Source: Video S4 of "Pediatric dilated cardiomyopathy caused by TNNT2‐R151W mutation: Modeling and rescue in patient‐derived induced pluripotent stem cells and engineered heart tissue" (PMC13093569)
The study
The authors made iPSC lines from two unrelated children (DCM1, DCM2) heterozygous for TNNT2-R151W, and from each a line that also overexpresses wild-type TNNT2 (wtTNNT2-OE, with EGFP). They compare cardiomyocytes and engineered heart tissues (EHTs) made from them.

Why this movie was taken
It is one of four EHT contraction videos (R151W and wtTNNT2-OE, for DCM1 and DCM2). The caption does not say which; from the order this is probably wtTNNT2-OE from DCM2, but that is unsure. EHTs are cells in a fibrin/Matrigel gel cast around flexible PDMS pillars (1.2 mm diameter, 12 mm long, 6.5 mm apart), recorded by video microscopy on day 14 under 1 Hz stimulation. The image is greyscale, with no fluorescent marker described. Single panel, no clock or scale bar. The paper gives 3.79 µm/pixel for its recordings (not confirmed for this file); frame rate is not stated.

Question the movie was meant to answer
Does the tissue or pillar move under stimulation, by how much, and in what rhythm?

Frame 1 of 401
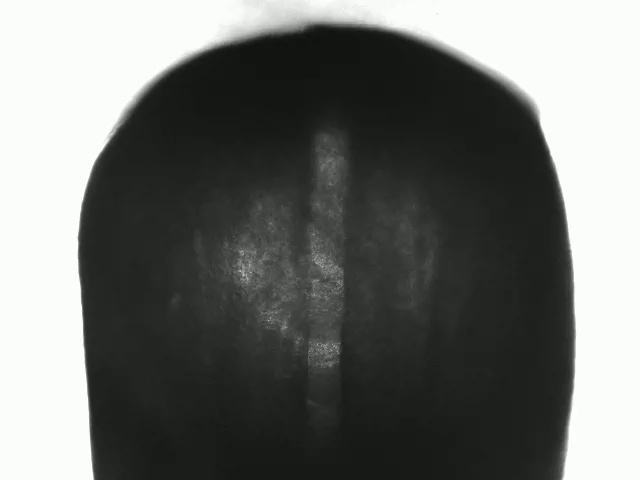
This is one end of an engineered heart tissue: iPSC-derived cardiomyocytes in a fibrin/Matrigel gel that has compacted into a dense, continuous body, so thick that it blocks most of the transmitted light. The tissue's rounded end probably wraps a flexible PDMS pillar, and its flanks run out of the field, presumably toward the second one. The paler central zone is about as wide as a pillar if the paper's scale applies, so light is probably passing through the post there; the narrow strip within it is probably part of the holder or post, not muscle.

In cardiomyocytes generally, each paced action potential releases calcium, which binds troponin C. Troponin T anchors that complex to tropomyosin, so the signal shifts tropomyosin and lets myosin pull on actin. Cells coupled through the tissue then shorten together and bend the pillars, whose recoil helps restretch them. R151W alters troponin T; added wild-type protein could compete with the mutant for places in the thin filament. In mice carrying Tnnt2 R141W, extra wild-type transcript did attenuate the disease (PMC5147943). The experiment asks how much force reaches the pillar at 1 Hz, and how regularly.

At this moment the tissue is intact and smoothly outlined. Blurred, paler material lies beyond its tip; it may be loose matrix or part of the mounting, and a single frame cannot show whether it is attached to the muscle. Nor can it show whether the tissue is relaxed or contracted, or which line it is.

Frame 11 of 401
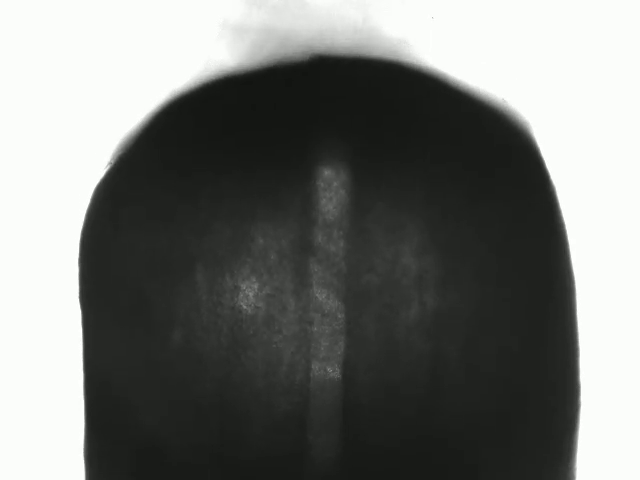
The cardiomyocytes are contracting together and pulling this end of the tissue inward, toward the presumed second pillar. The tissue stays still through frame 4, so the opening frame shows a relaxed state. Its tip then shifts about 0.11 mm by frame 11, if the paper's scale applies, and it is slowing but still moving, so this is not yet peak shortening. The central strip travels with the tissue, slightly farther than the tissue's edge. This favours part of the bending post over a fixed holder and suggests that force is reaching the pillar.

The flanks widen by about 4% near the base, as muscle of constant volume should when it shortens; the shift brings broader tissue there, but that explains only about a third of the widening. The paler patches dim, probably because the tissue thickens or the post tilts. Calcium-activated thin filaments are presumably letting myosin cycle throughout the coupled tissue. Whole-field drift is ruled out as the cause, because the blurred material beyond the tip stays in place while the tissue pulls away from it. That material is therefore probably not carried by the muscle. Relaxation and rhythm are not yet visible.

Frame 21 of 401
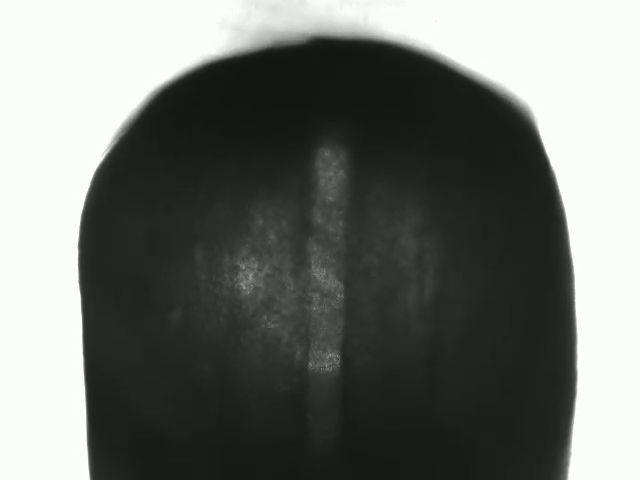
The tissue passes peak shortening and begins to relax. Its tip creeps inward by only about 0.015 mm more, peaks at frame 14, then moves back outward, slowly at first and faster after about frame 16. The peak shift is therefore about 0.13 mm if the paper's scale applies, reached about nine frames after motion began, and a little over 60% is recovered by now. The flanks narrow near the base and the paler patches brighten, reversing the earlier changes, which supports a real contraction cycle over drift.

In cardiomyocytes generally, SERCA and the sodium-calcium exchanger clear calcium, troponin C releases it, and tropomyosin again blocks myosin sites. Cross-bridges then detach, and here the bent pillar probably pulls the softening muscle back.

The strip's texture moves as one piece: its outer end, its middle and a faint mark near its inner end all shift about 0.15 mm at the peak and return together. Only the inner edge of its bright band moves much less, so that edge is probably a boundary of light that the textured material passes beneath. The strip travels slightly farther than the tip's outline, perhaps because the two lie at different depths on a tilting post. Relaxation is incomplete and rhythm is still untested.

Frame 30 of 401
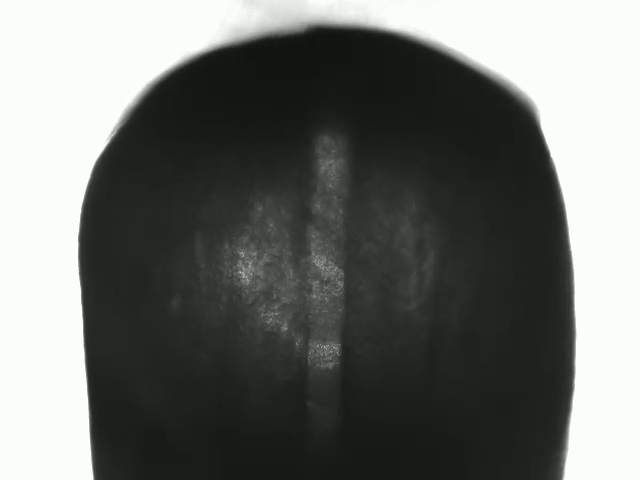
The cardiomyocytes are finishing relaxation, and this end of the tissue settles close to its resting position. The tip moves outward by a further 0.04 mm or so, if the paper's scale applies, which recovers nearly all of the contraction shift. More than half of that return comes by frame 23-24, and the rest is a slow creep that is still just detectable at frame 30.

A fast-then-slow tail is expected as the last cross-bridges detach and residual calcium is cleared. The recoiling pillar also pulls less as it straightens, and the viscous fibrin/Matrigel probably adds drag; the movie cannot separate these causes. The flanks narrow slightly near the base and the paler patches brighten further, consistent with the muscle lengthening and thinning.

The strip and the tissue beside it slide back together, so the muscle shows no sign of slipping along whatever structure the strip belongs to. No second beat has begun, so rhythm remains untested, and without a frame rate the relaxation time cannot be given in seconds.

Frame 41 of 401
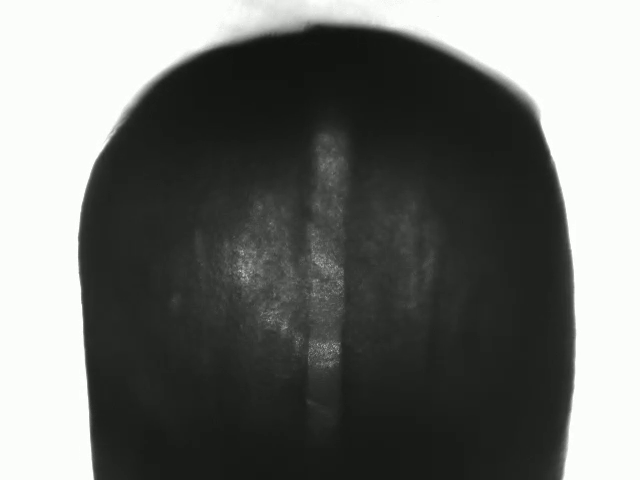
The tissue is in diastole: the cardiomyocytes stay relaxed together, and no second beat begins. The only motion is a slow outward creep of the tip, about 0.006 mm if the paper's scale applies, which slows until the last few frames are nearly still. This continues the slow tail seen earlier, so full relaxation takes much longer than its fast phase. By now cytosolic calcium is probably low and tropomyosin is blocking most myosin sites, leaving pillar recoil and the viscous matrix to set the last small movement. The movie cannot separate that from a few slowly detaching cross-bridges.

No partial twitch or local flicker interrupts the pause, so this end shows no extra beat, although one interval says little about rhythm. The first contraction began at frame 5, so the cycle lasts more than 36 frames. If the tissue follows each 1 Hz stimulus and playback is in real time, the recording must exceed 36 frames per second; the next onset will test the interval.

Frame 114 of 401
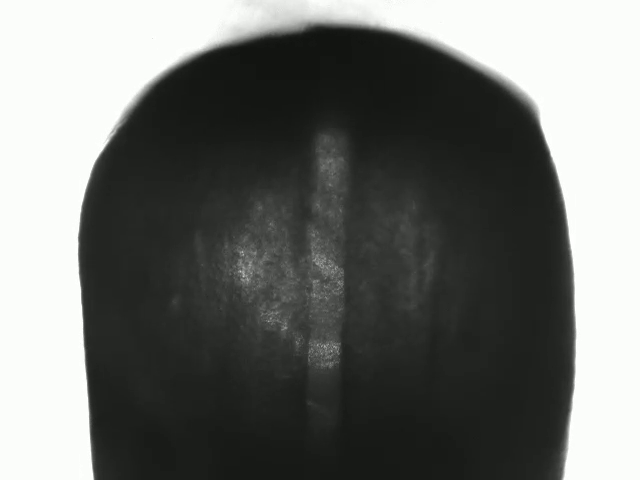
The cardiomyocytes complete two more full twitches that closely repeat the first, so calcium stores and cross-bridges have evidently recovered between beats. The tissue begins to move again near frame 45 and peaks at frame 54, then rests until about frame 84 and peaks once more at frame 94. Each time the tip moves in by about 0.125 mm, assuming the paper's scale, within about 1% of the first beat, and the paler patches dim and brighten as before. Half of the shift is recovered six or seven frames after each peak and nine tenths after twelve or thirteen. At frame 114 the outline matches frame 41, so the tissue shows no lasting shortening, slackening or drift.

The three peaks are 40 frames apart, which would mean 40 frames per second if the tissue follows 1 Hz in real time. Because these are consecutive beats of equal depth, alternans, in which strong and weak beats take turns, is not seen. Nothing moves between the twitches except the slow tail of relaxation, so the muscle also shows no extra beat.

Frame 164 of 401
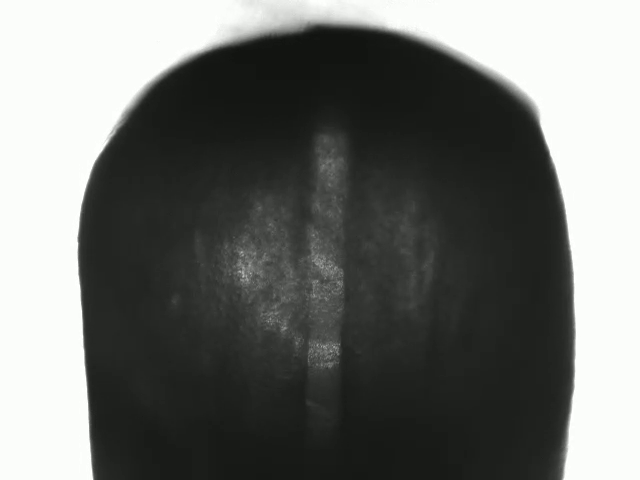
The cardiomyocytes complete one more full twitch, again contracting and relaxing as a coupled tissue. This end is at rest through frame 122, is pulled inward by about 0.11 mm at frame 131 (paper's scale), peaks at about 0.125 mm at frame 134, is nearly two thirds of the way back at frame 139, and has almost fully relengthened by frame 147. The peak comes 40 frames after the last one, so the interval has held for three cycles.

This beat directly follows the one at frame 94, and the pause between them holds no other twitch. Its depth matches that beat to within about 1%, so there is still no sign of alternans. Similar consecutive beats suggest that calcium stores refill, and release recovers, within each interval. At frame 164 the outline matches frame 114, so the tissue shows no lasting shortening or fatigue.

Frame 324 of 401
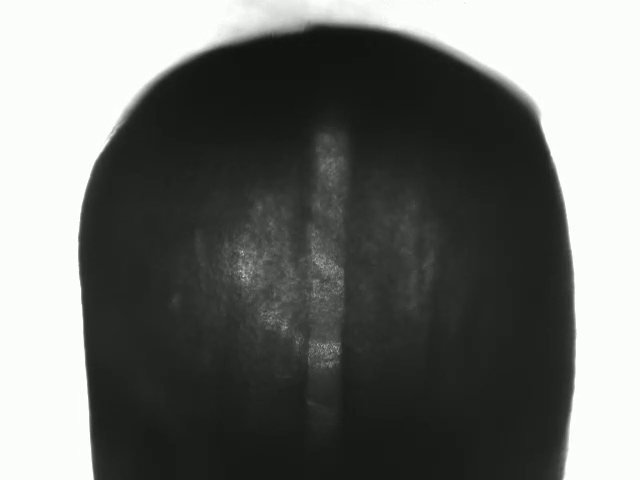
The cardiomyocytes complete four more full twitches and are back in diastole. The tip peaks at frames 174, 214, 254 and 294, each time about 0.125 mm inward if the paper's scale applies and alike to within about 1%. Every beat rises in about nine frames and loses nine tenths of its shift some thirteen frames after the peak. The muscle therefore neither fades nor strengthens, and relaxation does not slow, so calcium release and removal are probably repeating closely from beat to beat.

At frames 319 and 324 the tip, flanks and central strip lie where they did at frame 164, within a few micrometres, so the tissue has not shortened, slackened or slipped. Calcium clearance and cross-bridge detachment are then probably keeping pace with pacing, because diastolic calcium building up would be expected to leave the tissue shortened.

The intervals all remain 40 frames, with no missed beat and no extra one. Frame 324 falls late in the pause, just before the next twitch would be due.

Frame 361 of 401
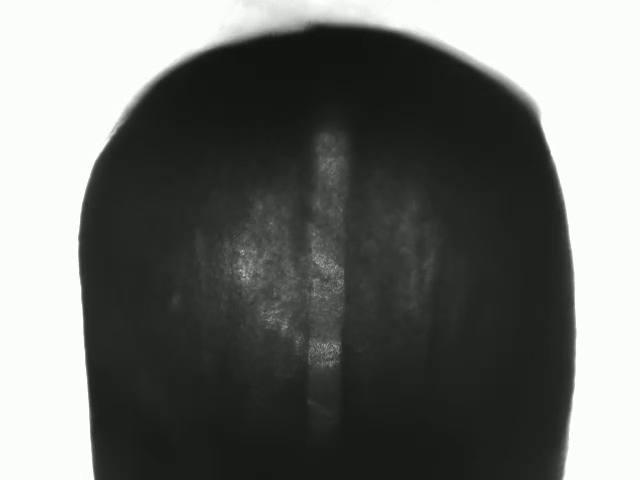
The cardiomyocytes complete one more full twitch, and it is as strong as the first, so the beat has not faded over the recording. From rest at frame 324 they have pulled the tip inward by about 0.095 mm at frame 330; it peaks near frame 334 at about 0.125 mm and is still at 0.12 mm at frame 336, if the paper's scale applies. About three quarters is recovered by frame 343 and nearly all by frame 349, so relaxation follows much the same course as before. If the pillar's stiffness is constant, equal deflection implies similar peak force, probably because calcium release and thin-filament activation repeat closely at this rate.

The beat arrives on schedule, eight 40-frame cycles after the first, with every beat in between also on time, which supports steady pacing. No extra twitch interrupts this interval, and resting length at frame 361 matches frame 324. Without the partner line, this rhythm and strength cannot show whether wild-type troponin T improved force.

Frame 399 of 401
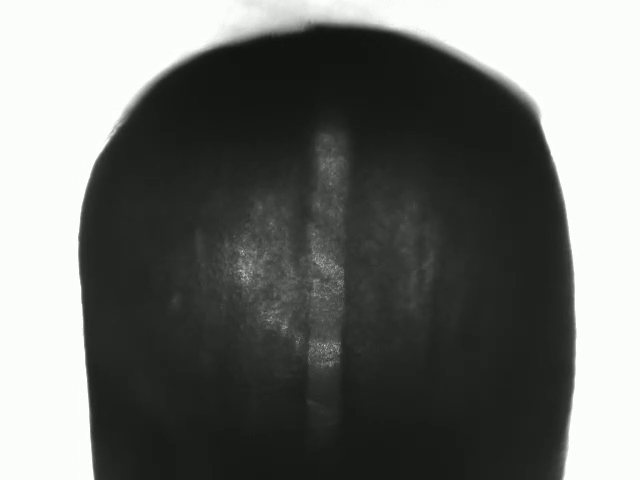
The cardiomyocytes complete a last full twitch, the tenth, and it matches the one before. The tip has moved inward about 0.03 mm at frame 367 and peaks at about 0.125 mm at frame 374, if the paper's scale applies. All ten peaks agree to within about 1%, so alternans and fatigue are not seen here, and calcium release and thin-filament activation are probably fully restored within each interval.

The muscle relengthens as before, recovering about half the shift by frame 380 and nine tenths by frame 386, then creeping back to its frame 361 resting outline by frame 399. The paler patches dim and brighten with it.

The peak falls about 40 frames after the last, on the schedule set by the first beat. The tissue therefore moves its end, and probably the pillar, by a steady amount in a regular rhythm throughout the recording. Whether that rate is 1 Hz depends on the unstated frame rate (40 per second would fit), and any benefit of wild-type troponin T needs the partner line.

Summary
The cardiomyocytes work as one coupled muscle. In cardiomyocytes generally, calcium binds troponin C, troponin T helps carry that signal to tropomyosin, and myosin then pulls on actin. Here the tissue starts at rest, begins shortening near frame 5 and peaks at frame 14, drawing its end inward by about 0.13 mm if the paper's scale applies. It relengthens quickly until about frame 24, then creeps back until almost frame 40. Calcium removal and pillar recoil probably drive the fast phase.

Ten twitches peak near frames 14, 54, 94, 134, 174, 214, 254, 294, 334 and 374, alike in depth to within about 1%. The tissue returns to the same resting edge each time, with no visible fatigue, lasting shortening or slippage. Calcium release and recovery therefore probably repeat closely. At 40 frames per second (inferred, not stated), the rise would take about 0.2 s and nine tenths of relaxation about 0.3 s.

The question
Yes, the tissue moves, by about 0.13 mm at its tip (scale unconfirmed), in a steady rhythm of one beat every 40 frames, with no missed or extra beat and no visible alternans. Blurred material beyond the tip stays still, so this is not drift. Two of the paper's three other videos (1 and 2) also beat every 40 frames, which fits a shared 1 Hz stimulus at 40 frames per second; Video 3 beats about every 34-35 frames, so that tissue may not be following the pacing if it was recorded at the same rate. The movie answers amount and rhythm clearly in relative terms, but only partly overall. The pillar's movement is inferred from the central strip, and no stimulus marker proves that pacing triggers each beat. This tissue moves several times farther than those in Videos 1 and 3 but no more than the one in Video 2. Because the lines are not labelled, and one tissue each proves little, that cannot show a benefit of added wild-type troponin T.

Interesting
First, relaxation has a fast phase and a long tail that almost fills the pause. Late cross-bridges, residual calcium or viscous matrix could cause it. I am confident of the tail, not the cause. Calcium imaging with force, faster pacing, and stretch-release under a myosin inhibitor would separate these.

Second, the strip and the tissue beside it move about 0.14-0.15 mm, slightly more than the tip's outline at 0.13 mm. The post may tilt, so that parts at different depths travel different distances, or tissue may strain unevenly around it; a force calculated from tip motion could then be biased. I am fairly sure of the difference. Side-view imaging of the post with tracked beads would test it.

Third, tissue on one side of the strip transmits more light than on the other, and both sides dim by roughly a tenth during contraction. Muscle or matrix may be unevenly thick, although post tilt could contribute. The asymmetry is clear; its meaning is a guess. Sectioning with troponin T staining, plus strain maps of both sides, would show whether the load is uneven.

